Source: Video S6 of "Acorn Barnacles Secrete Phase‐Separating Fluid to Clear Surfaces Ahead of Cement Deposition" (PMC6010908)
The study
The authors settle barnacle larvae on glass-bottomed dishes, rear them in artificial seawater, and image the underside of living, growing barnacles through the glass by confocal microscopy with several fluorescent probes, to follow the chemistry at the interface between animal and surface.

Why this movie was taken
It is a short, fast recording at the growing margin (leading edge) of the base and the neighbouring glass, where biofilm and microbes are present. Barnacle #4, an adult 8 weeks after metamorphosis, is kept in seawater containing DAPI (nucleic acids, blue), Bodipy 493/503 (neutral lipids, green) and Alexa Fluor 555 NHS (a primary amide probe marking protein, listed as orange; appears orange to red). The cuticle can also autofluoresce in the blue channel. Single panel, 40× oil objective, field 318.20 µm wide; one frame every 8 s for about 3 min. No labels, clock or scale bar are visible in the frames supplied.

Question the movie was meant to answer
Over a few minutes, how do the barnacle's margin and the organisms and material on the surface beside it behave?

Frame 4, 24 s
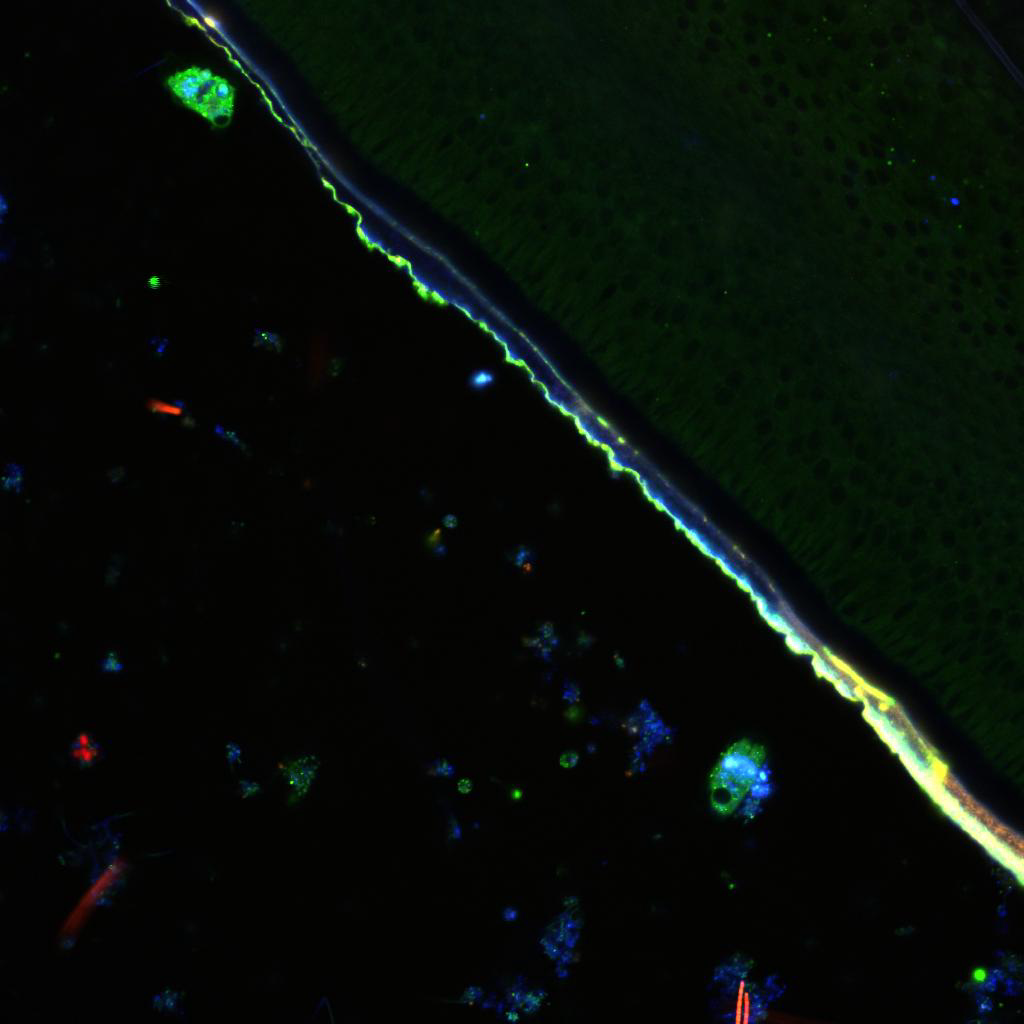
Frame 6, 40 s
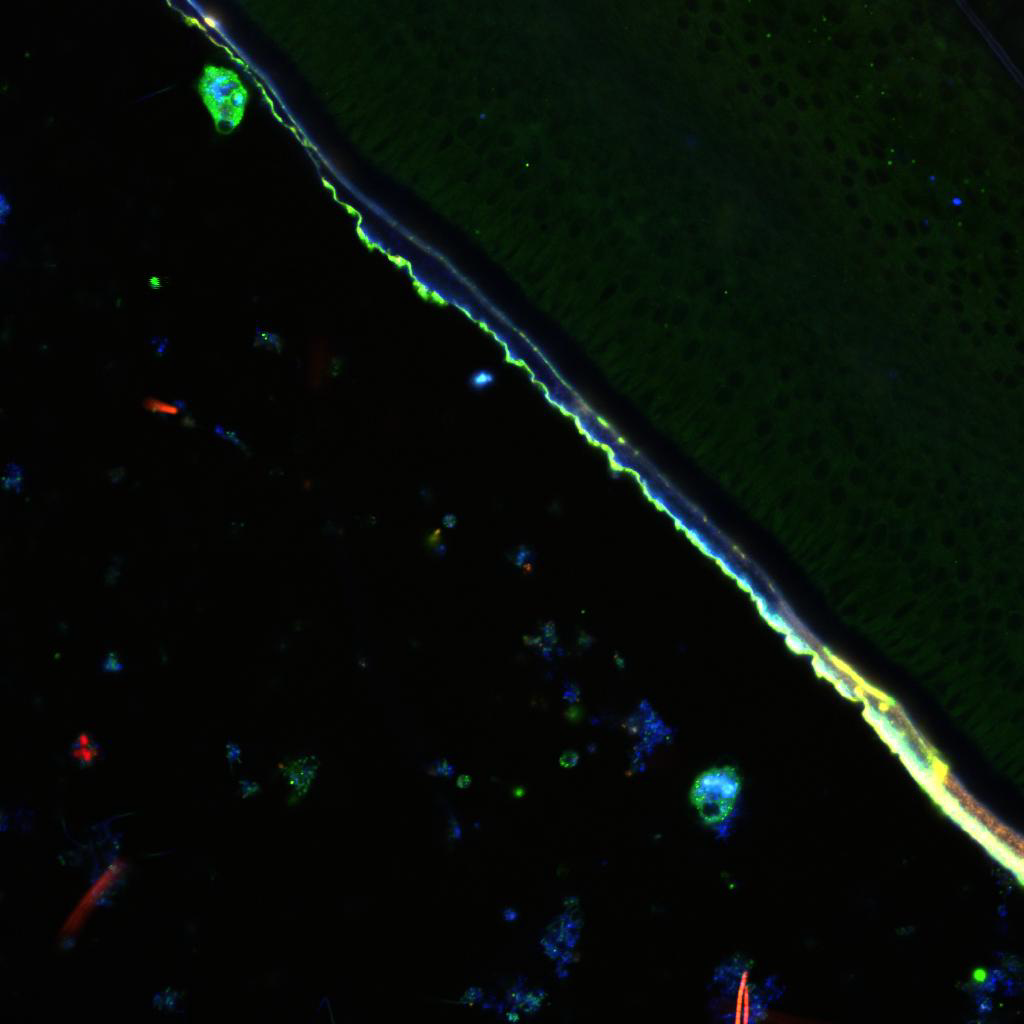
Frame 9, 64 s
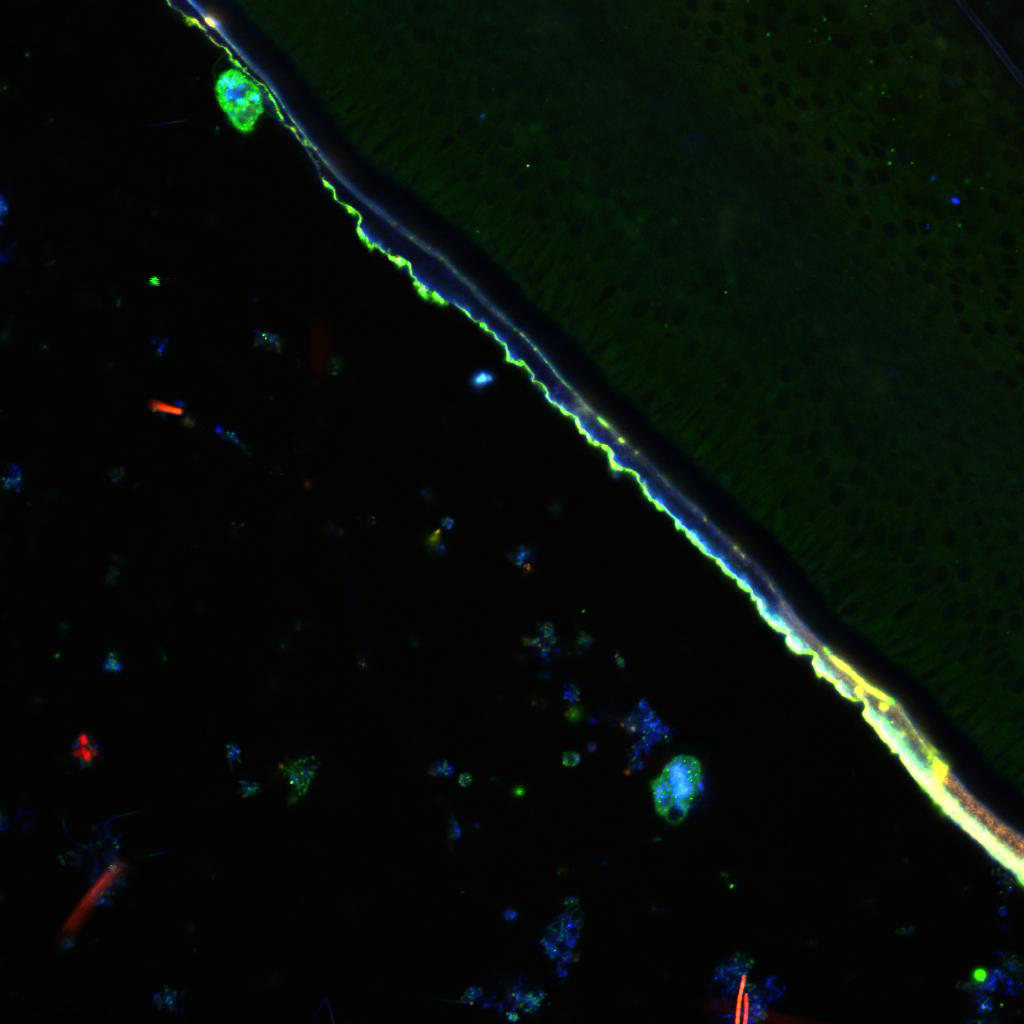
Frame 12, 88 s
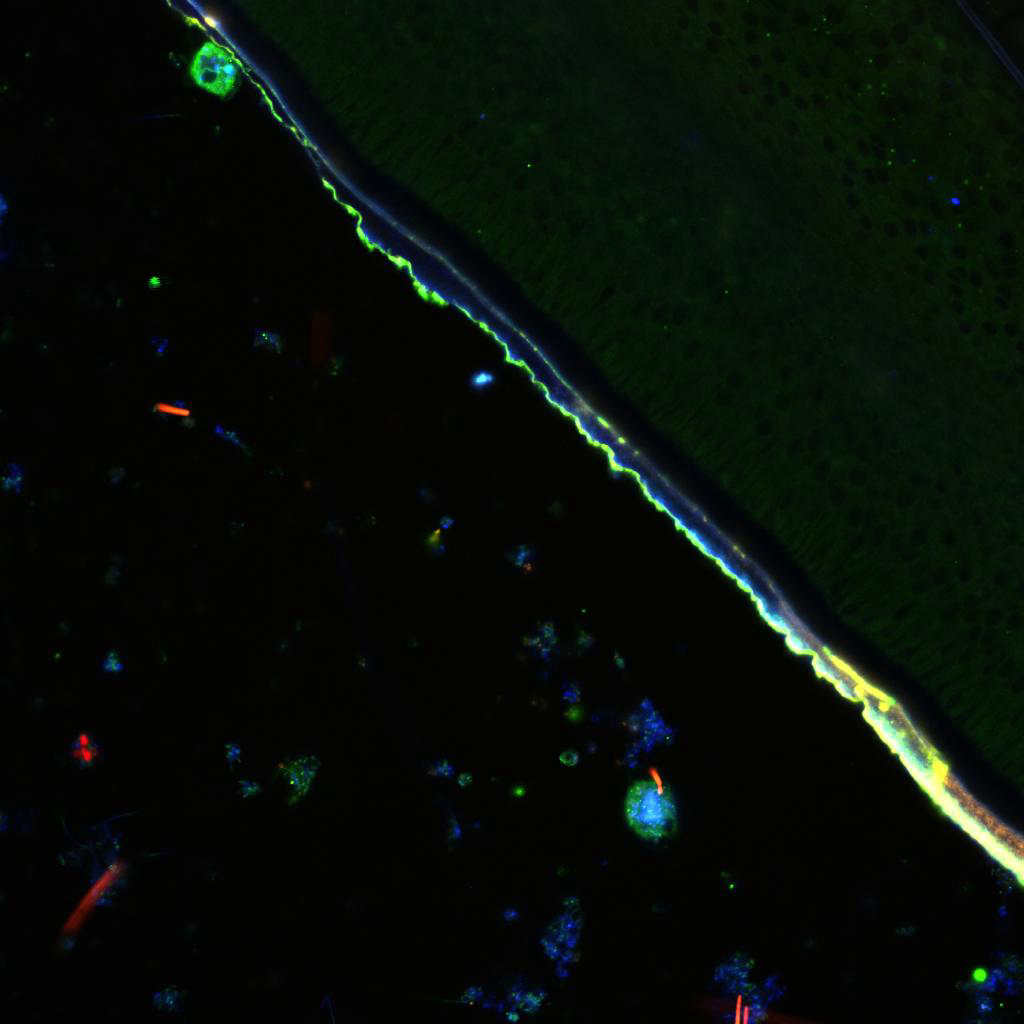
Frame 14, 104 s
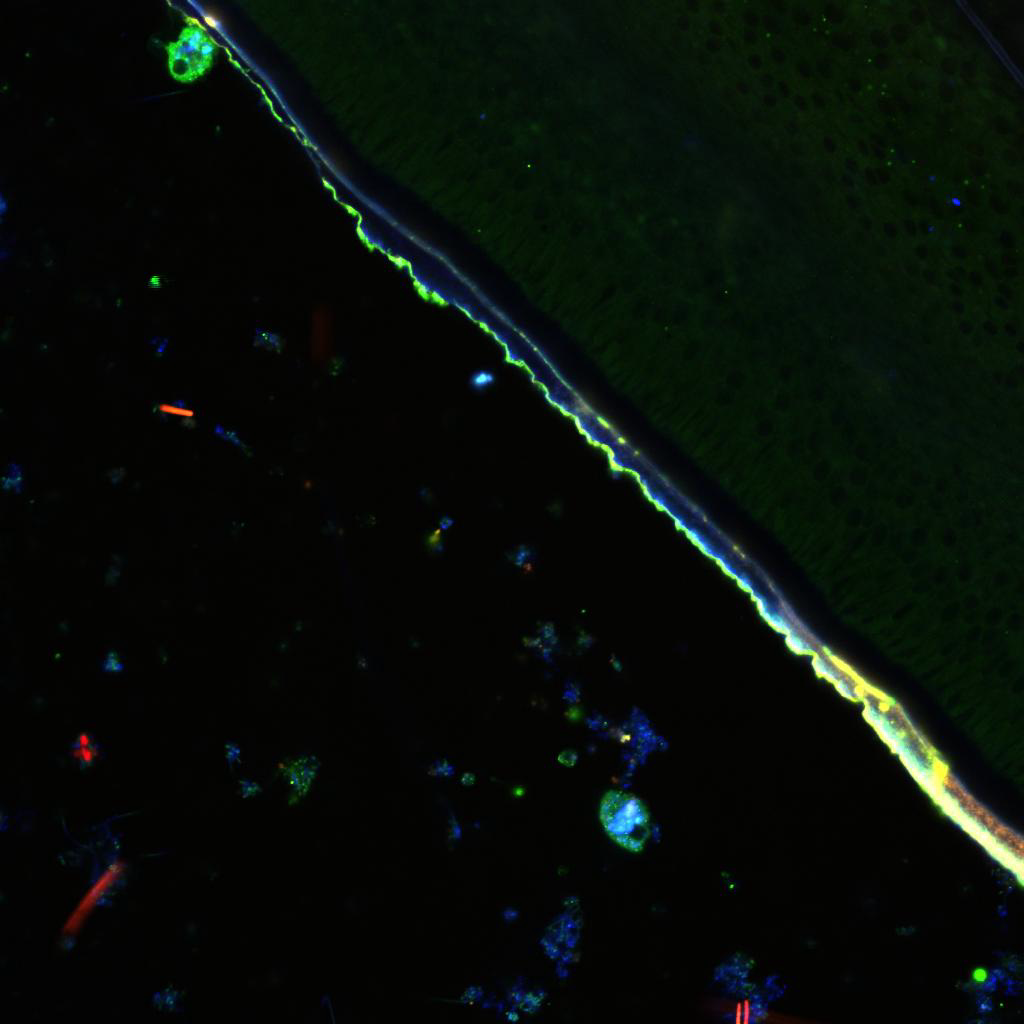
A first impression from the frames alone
The lipid-rich lip bends under a passing protist and recovers within about a minute. Seen: a short stretch of lip beside the protist moves toward the cuticle by about 1-1.5 µm. The dent travels with the cell, and the lip is back at its old line by 104 s. Cuticle, epithelium and distant lip do not move, so this is not stage drift. Inference: the outermost border is a compliant element in front of a rigid cuticle. It could be a thin elastic flap. It could also be a cohesive, lipid-rich secretion or phase boundary that recovers by interfacial tension. The second option would change what the border is, and the notes treated it only as a flap. The stained body stays a few micrometres off at first, so an unstained fringe of the cell probably does the pushing.

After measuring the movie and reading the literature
Barnacle's oily rim springs back after protist's push
In one recorded encounter, a single-celled organism pressing along the edge of a living barnacle bent the oily line in front of the cuticle inward by about 1.5 micrometres, and the line returned almost completely within about 8 to 16 seconds of release with its original small wrinkles.

An adult barnacle grows outward over glass behind a thin, lipid-stained line lying 2-3 µm in front of its cuticle. In this three-minute movie one protist approaches, presses along that line for about a minute and leaves. The first reader saw the line give way and come back. That is real, for the 1 of 1 protists that reached the margin. 

I straightened the margin and followed the line in the red channel, where the cell is dim. The line is still until the cell arrives, moves toward the cuticle by 1.2-1.6 µm beside it, and returns. The dent follows the cell along the margin and back (rank correlation 0.98 over nine successive frames). Untouched line moves less than 0.25 µm; drift is under half a pixel. 

One correction: a minute is the length of the visit. Once released, a place returns in about one or two 8 s frames, and one stretch was pressed and released twice. The fine wrinkles then match those before (r=0.94, against at most 0.26 for misaligned copies). 

What the line is made of, and why it returns, is untested here: no force, z-stack or photobleaching exists for this file. The paper names such a border as the lipid-rich outer phase of a cleaning secretion over a watery gel. For this very movie it says the secretion is compliant and a physical barrier against larger microbes, so the reader's 'second option' is the paper's headline. I read all of the paper and its four figures and found no dent, recoil or rate. My inference is that a simple liquid edge would lose its wrinkles; fast return with wrinkles restored suggests a solid-like skin or gel. 

Several measurements count against a clean reading. While pressed, the line's shape changes (r falls to 0.62). It dims by 20% and area is lost without an outward bulge, as expected if a slanted sheet, which the paper's side view shows, tilts out of the plane. A faint strand remains in the gap afterwards. A flap of lipid-soaked old cuticle would behave alike and is not excluded. Four other movies show what looks like the same border, but at 15-minute intervals cannot test recoil. 

The cell's weakly stained rim probably makes first contact; its bright body is still about 3 µm away when the line moves. 

Verdict: a real, measurable detail, unreported in the source, of a barrier the authors already describe, from one encounter. Best next test: fast z-stacks with a calibrated micro-needle, plus lipid photobleaching recovery.

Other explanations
1) Thin flap of old cuticle soaked with lipid, bending elastically, 28%. For: ribbon-like segment anchored at a node; paper says the fluid infuses cuticle and moulted cuticle tears. Against: lip is yellow-green and weakly blue, whereas cuticle is blue-rich; resembles the named secretion in S1/S4/S5/S7. Not excluded. 
2) Liquid boundary restored by surface tension, 8%. For: the paper calls it a fluid that flows. Against: fine wrinkles and brightness pattern return. 
3) Slanted sheet tilting through the focal plane, 40% as a contributor (not exclusive). For: side view in Fig 4e, 20% dimming, no bulge. Against as sole cause: line stays bright at a new position. The sheet would still be pushed and return. 
4) Cell sticks to the lip and pulls it back as it leaves, 7%. For: a lasting strand. Against: return stops at the old wrinkled line. 
5) Flow or suction instead of contact, 10%. For: the 3 µm gap in frames 5-6. Against: fringe partly fills it. 
6) Drift, focus or compression, <2%: drift ≤0.46 px against 4-5 px. 
7) Glare from the bright cell, <3%: displacement is away from the cell and agrees in red and green where lip is uncovered.

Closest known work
PMC6010908 (opened, whole text): nearest known, the source itself. Same movie and structure, called compliant and a physical barrier to larger microbes. Left as new: the measured 1.2-1.6 µm dent, return in about 8-16 s, two cycles at one site, and restored wrinkles, which argue for a solid-like rather than freely flowing face. 
PMC11818484 (opened, keyword passages only): barnacle-inspired materials review citing the 2018 paper; no recoil in the passages returned. 
PMC10410215 (search snippet only): AFM viscoelasticity of a cement protein's fibres in vitro; different species and material. 
PMC4275868 (snippet only): mechanics of cured foam cement of Dosima. 
PMC9968147 (snippet only): flexible goose-barnacle cuticle; bears on the flap rival. 
Eight searches reach PubMed Central titles and abstracts only; Burden et al. and Gohad et al. not opened.

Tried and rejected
- Drift, bleaching, repeated frames: drift ≤0.46 px, no repeats. 
- Green-channel tracking under the cell fails (false +2.3 px, missing values); red used. 
- 2.7 µm maximum in frame 7 rejected as a jump to the cuticle. 
- First wrinkle-memory test (quadratic detrend, r=0.97) was weak because the coarse outline alone could give it; redone on fine scale with shifted null and untouched control. 
- S7 border tracing over hours failed, tracker jumped to an inner band; no conclusion. 
- Rigid-segment reading dropped: contour r falls to 0.62 while pressed. 
- Suspected cell deposit at s=120-130: no lasting change (blue 25 to 23). 
- 'Recovers within about a minute' replaced by about 8-16 s per place. 
- Modulus not estimated: force unknown.

